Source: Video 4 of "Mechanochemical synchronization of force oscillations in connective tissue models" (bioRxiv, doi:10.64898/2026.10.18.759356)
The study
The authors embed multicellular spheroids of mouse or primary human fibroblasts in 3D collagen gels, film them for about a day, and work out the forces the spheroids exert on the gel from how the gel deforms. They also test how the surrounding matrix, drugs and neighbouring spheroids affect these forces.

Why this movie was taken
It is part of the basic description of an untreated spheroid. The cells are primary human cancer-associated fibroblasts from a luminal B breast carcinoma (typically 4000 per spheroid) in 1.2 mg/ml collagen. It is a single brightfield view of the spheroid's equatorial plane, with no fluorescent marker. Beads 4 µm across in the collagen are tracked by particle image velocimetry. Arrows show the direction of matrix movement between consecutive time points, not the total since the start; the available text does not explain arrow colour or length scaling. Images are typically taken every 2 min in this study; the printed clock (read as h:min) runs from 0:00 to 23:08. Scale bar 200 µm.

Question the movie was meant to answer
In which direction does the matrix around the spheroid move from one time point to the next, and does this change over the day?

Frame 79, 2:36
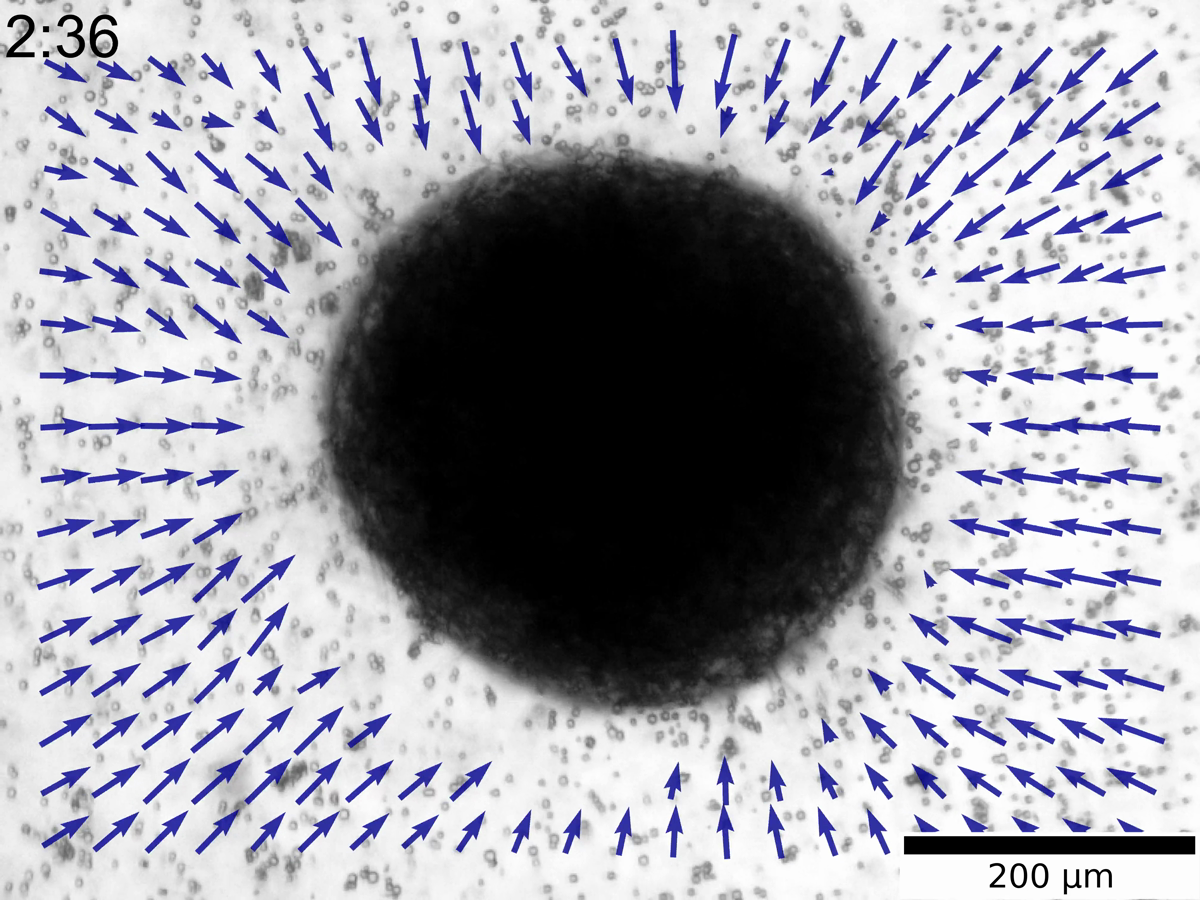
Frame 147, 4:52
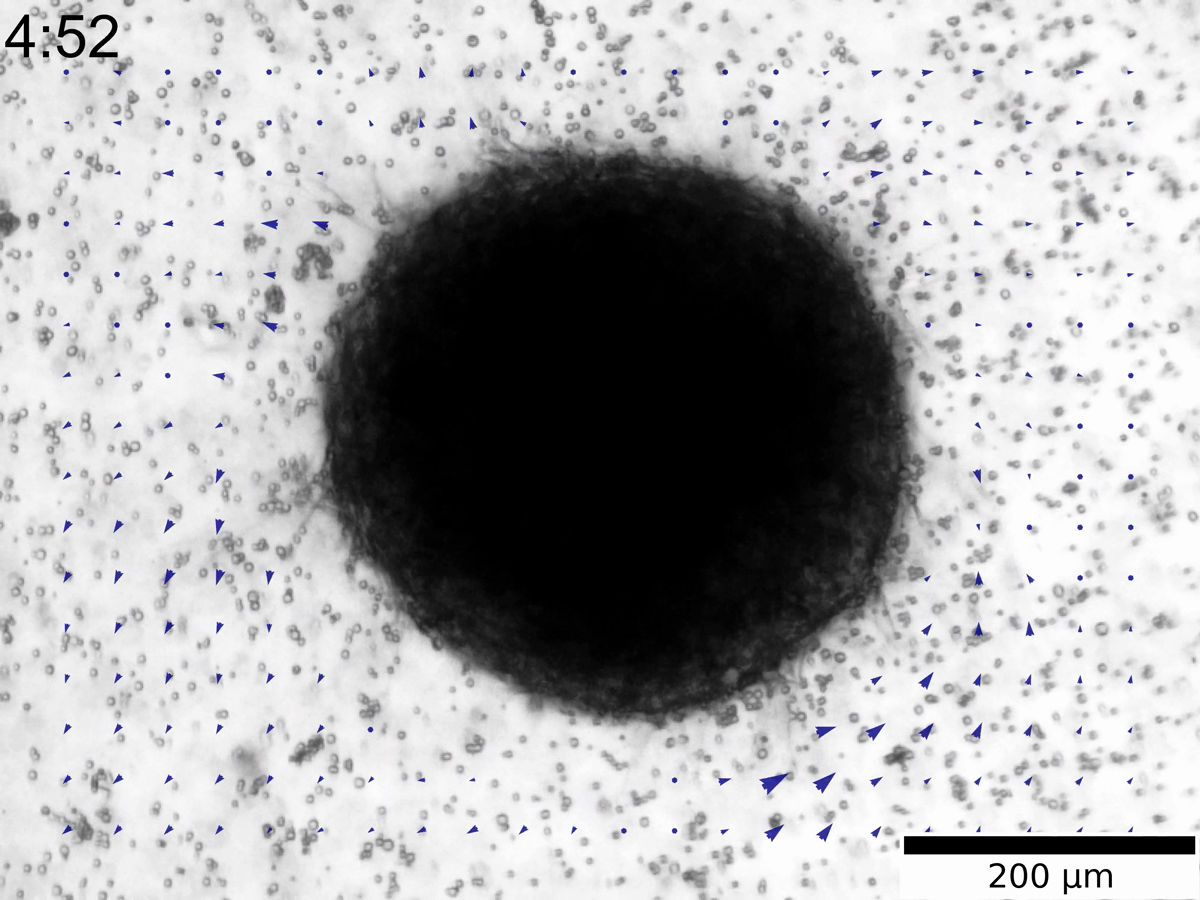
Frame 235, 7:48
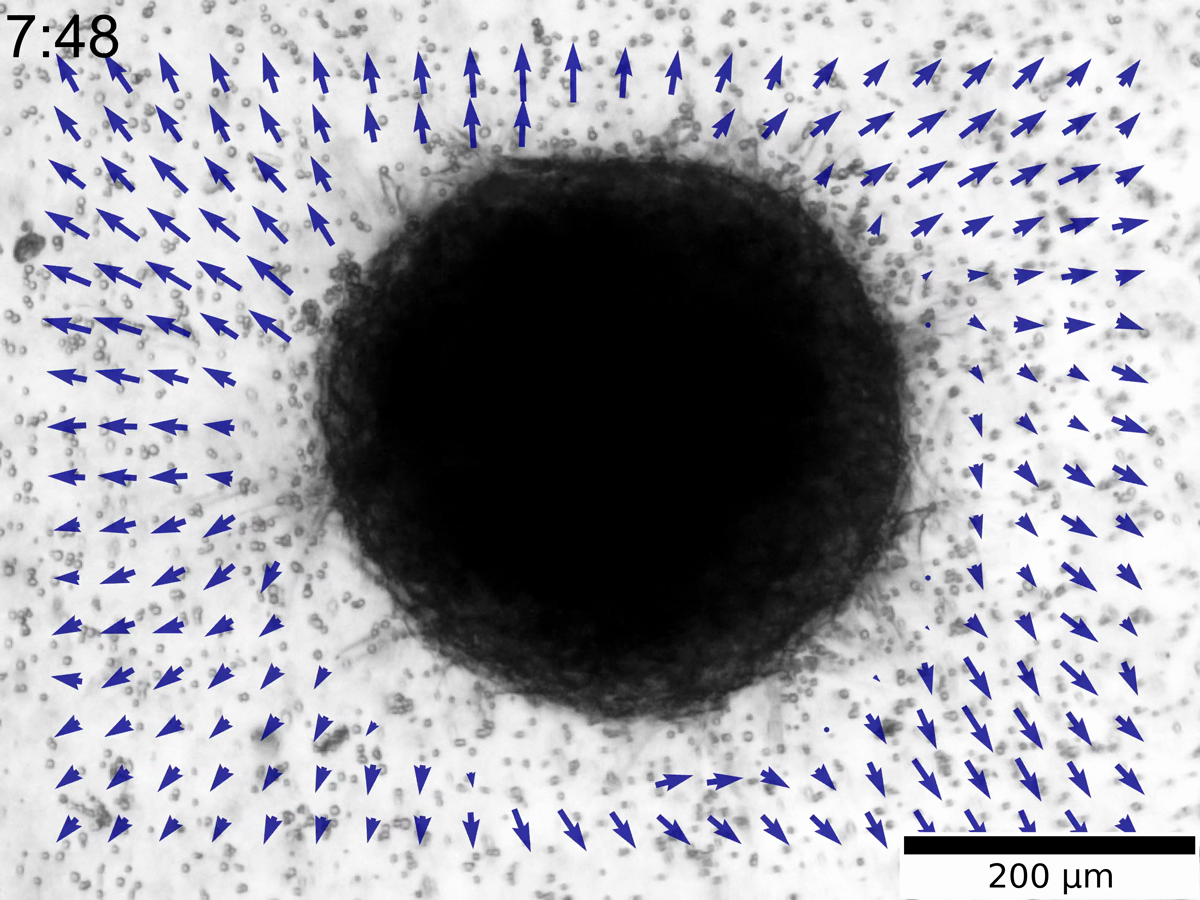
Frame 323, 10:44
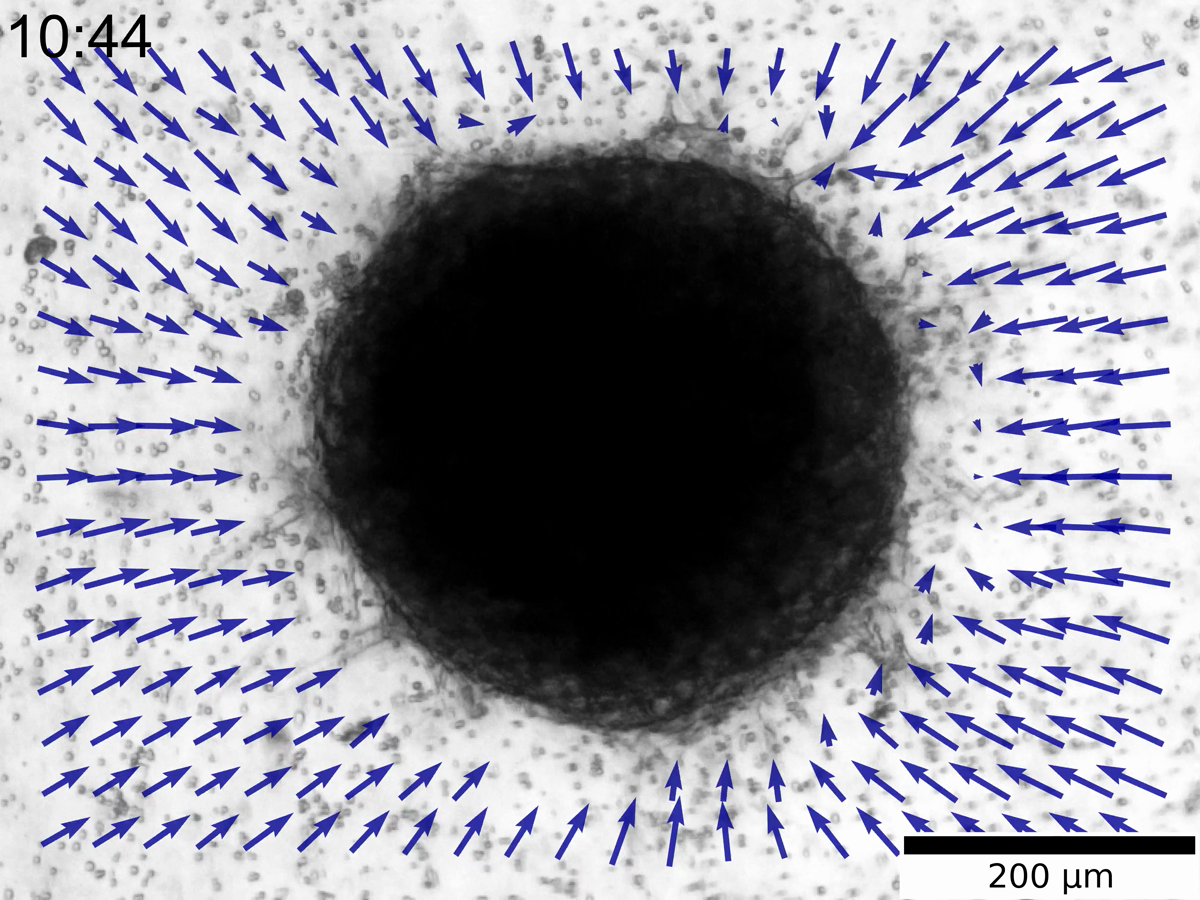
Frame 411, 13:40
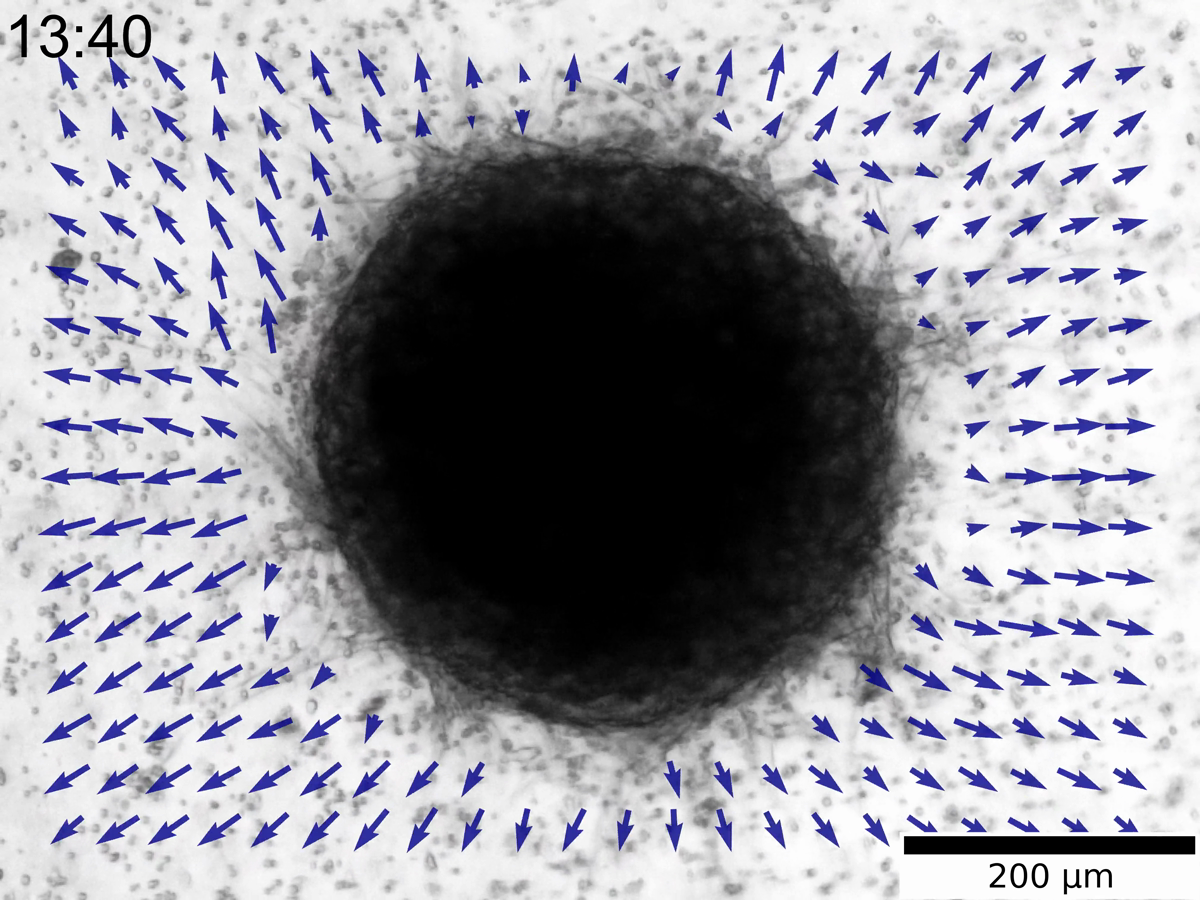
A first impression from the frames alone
Synchronised gel-wide releases interrupt the inward pull of a fibroblast aggregate. Seen: collagen steps outward on every side within one 4-min clock step (7:48, 13:40, 16:36, 17:52), then is drawn back (10:44, 19:32, 23:08). My notes count about 50 such steps from 2:28 on. Established: single fibroblasts pull and retract individually, so thousands of unsynchronised cells should average to a smooth pull. Inference: many cells briefly drop their tension together and then re-contract. Coupling could be chemical (calcium, gap junctions, a diffusing signal) or mechanical, through the tensed fibre network. The background does not mention reversals. Similar twitches are published for luminal B spheroids (PMC7192581), so the phenomenon may be known, but its trigger is not shown.

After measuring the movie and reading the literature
Fibroblast ball repeatedly lets go, then pulls again
A ball of thousands of fibroblasts pulls in the gel around it, but about every 20 minutes it loosens its pull on all sides at once and then pulls back in, which is what the source paper itself reports as "force oscillations".

What cannot be tested here comes first: this movie has no cell-free gel, no killed spheroid on the same stage and no calcium or myosin signal, so it cannot show what starts each pulse.

What is seen is clear. I followed the beads themselves, with the drawn arrows masked and drift fitted out. For two hours the gel moves inward. From 2:32 this is broken by 61 outward jumps, a median of 20 min apart; 49 reach at least 1 µm, above the largest sideways control value of 0.6 µm. In 57 of 57 jumps above 0.5 µm at least seven of eight sectors move outward in the same 4-min step. Jumps grow from about 1 to 4-6 µm and are recovered within about 12 min. A slightly stronger inward pull comes first. Of the named frames, 7:48 and 13:40 are small events, and 10:44, 19:32 and 23:08 follow releases.

Imaging artefact is unlikely. Release size is about constant from 240 to 520 µm from the centre, unlike a magnification change. Three measurements leaned the other way: sharpness shifts at releases in the main movie, though arrows confound it; event times coincide marginally with those of SI Video 1 (0.42 against 0.40); and a strict 5-SD test kept only 18 events, because the pulses inflate its noise estimate.

A second CAF spheroid has 51 such events, 51 of 51 on all sides. The collagen half of SI Video 10 has six weak pulses. Healthy fibroblasts have five peaks, one of them large. One alginate recording has none after settling. So regular strong pulsing is counted in two CAF spheroids, not in fibroblasts at large. In the paper's traces, by eye, sister spheroids pulse at their own times and those given hydrogen peroxide stop.

The first reader's shared loss of tension is right in outline but incomplete: the paper describes a force rise, fast fall and slow recovery. The suspected coupling is tested there: calcium waves at pulse onset, fewer and smaller pulses on calcium chelation, more frequent but smaller ones with connexin-43 blocked, synchrony between spheroids.

The finding is real and already reported. The movie's legend names it, Figure 1c plots it, and Extended Data Figure 18 shows it in all directions. The same group described synchronised twitching of luminal B spheroids in 2020 (PMC7192581). Nothing is left as new except one unexplained large pulse in one healthy-fibroblast spheroid, which is weak evidence for anything.

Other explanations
1) Stage, focus or incubator disturbance (about 1-2%). For: in the main movie sharpness shifts 16% at 37 large releases against 4% typical, and |motion| correlates with |sharpness change| (rho 0.36), though arrow overlay confounds both; in SI Video 1 the sharpness change at 34 releases is only slightly above other steps (0.26% against 0.19%); main and SI Video 1 event times coincide at 0.42 against a shift-null 95th percentile of 0.40, borderline, and the recordings are not known to be simultaneous. Against: release is about flat from 240 to 520 µm (3.1, 3.3, 2.6, 2.9 µm) and from 236 to 779 µm in SI Video 1, whereas a magnification change grows with distance; brightness is unchanged in SI Video 1; by eye, sister controls pulse at different times and H2O2-treated spheroids stop. 2) Collagen rupture or slip (about 1%). Against: near-isotropic and recovered in about 12 min; the authors report no rupture (SI Video 7 legend; movie not opened). 3) Arrow-display artefact (<1%). Against: independent bead tracking. 4) Release by a few cells dragging the whole gel, or a fast wave rather than simultaneous release: sector SD about 0.2 µm argues against a few cells; a sub-minute wave cannot be tested at 4 min and is what the paper reports.

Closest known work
Nearest: PMC7192581 (eLife 2020, opened), same group, 4000 primary luminal B cells in collagen; "collective twitching" synchronised across the spheroid, isotropic inward-outward bead motion, 15 min contraction and 5 min relaxation, 2-20 µN, origin unknown. Same phenomenon; differs in calling the cells breast cancer cells and giving no mechanism. Nothing is left as new beyond that paper and the source. PMC13738475 (abstract-only record of the source preprint, opened). PMC3653915 (opened): periodic calcium-linked contractions of myofibroblasts, subcellular and low-amplitude; no spheroid-wide release. PMC6299091 (abstract only): gap-junction-dependent synchronised calcium oscillations in feather mesenchyme; different tissue, no gel release.

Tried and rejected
Frozen or repeated frames: none (lowest frame difference 3.2 grey levels). Drift: fitted out. Magnification or focus: radial profile flat, though sharpness does shift in the main movie (confounded). Shared disturbance: coincidence with SI Video 1 borderline, inconclusive. 5-SD peak test: 18 events only, SD inflated by the pulses. Wave direction: not attempted at 4-min sampling. One script failed on a missing library; a view of other9 failed as I had not opened it.

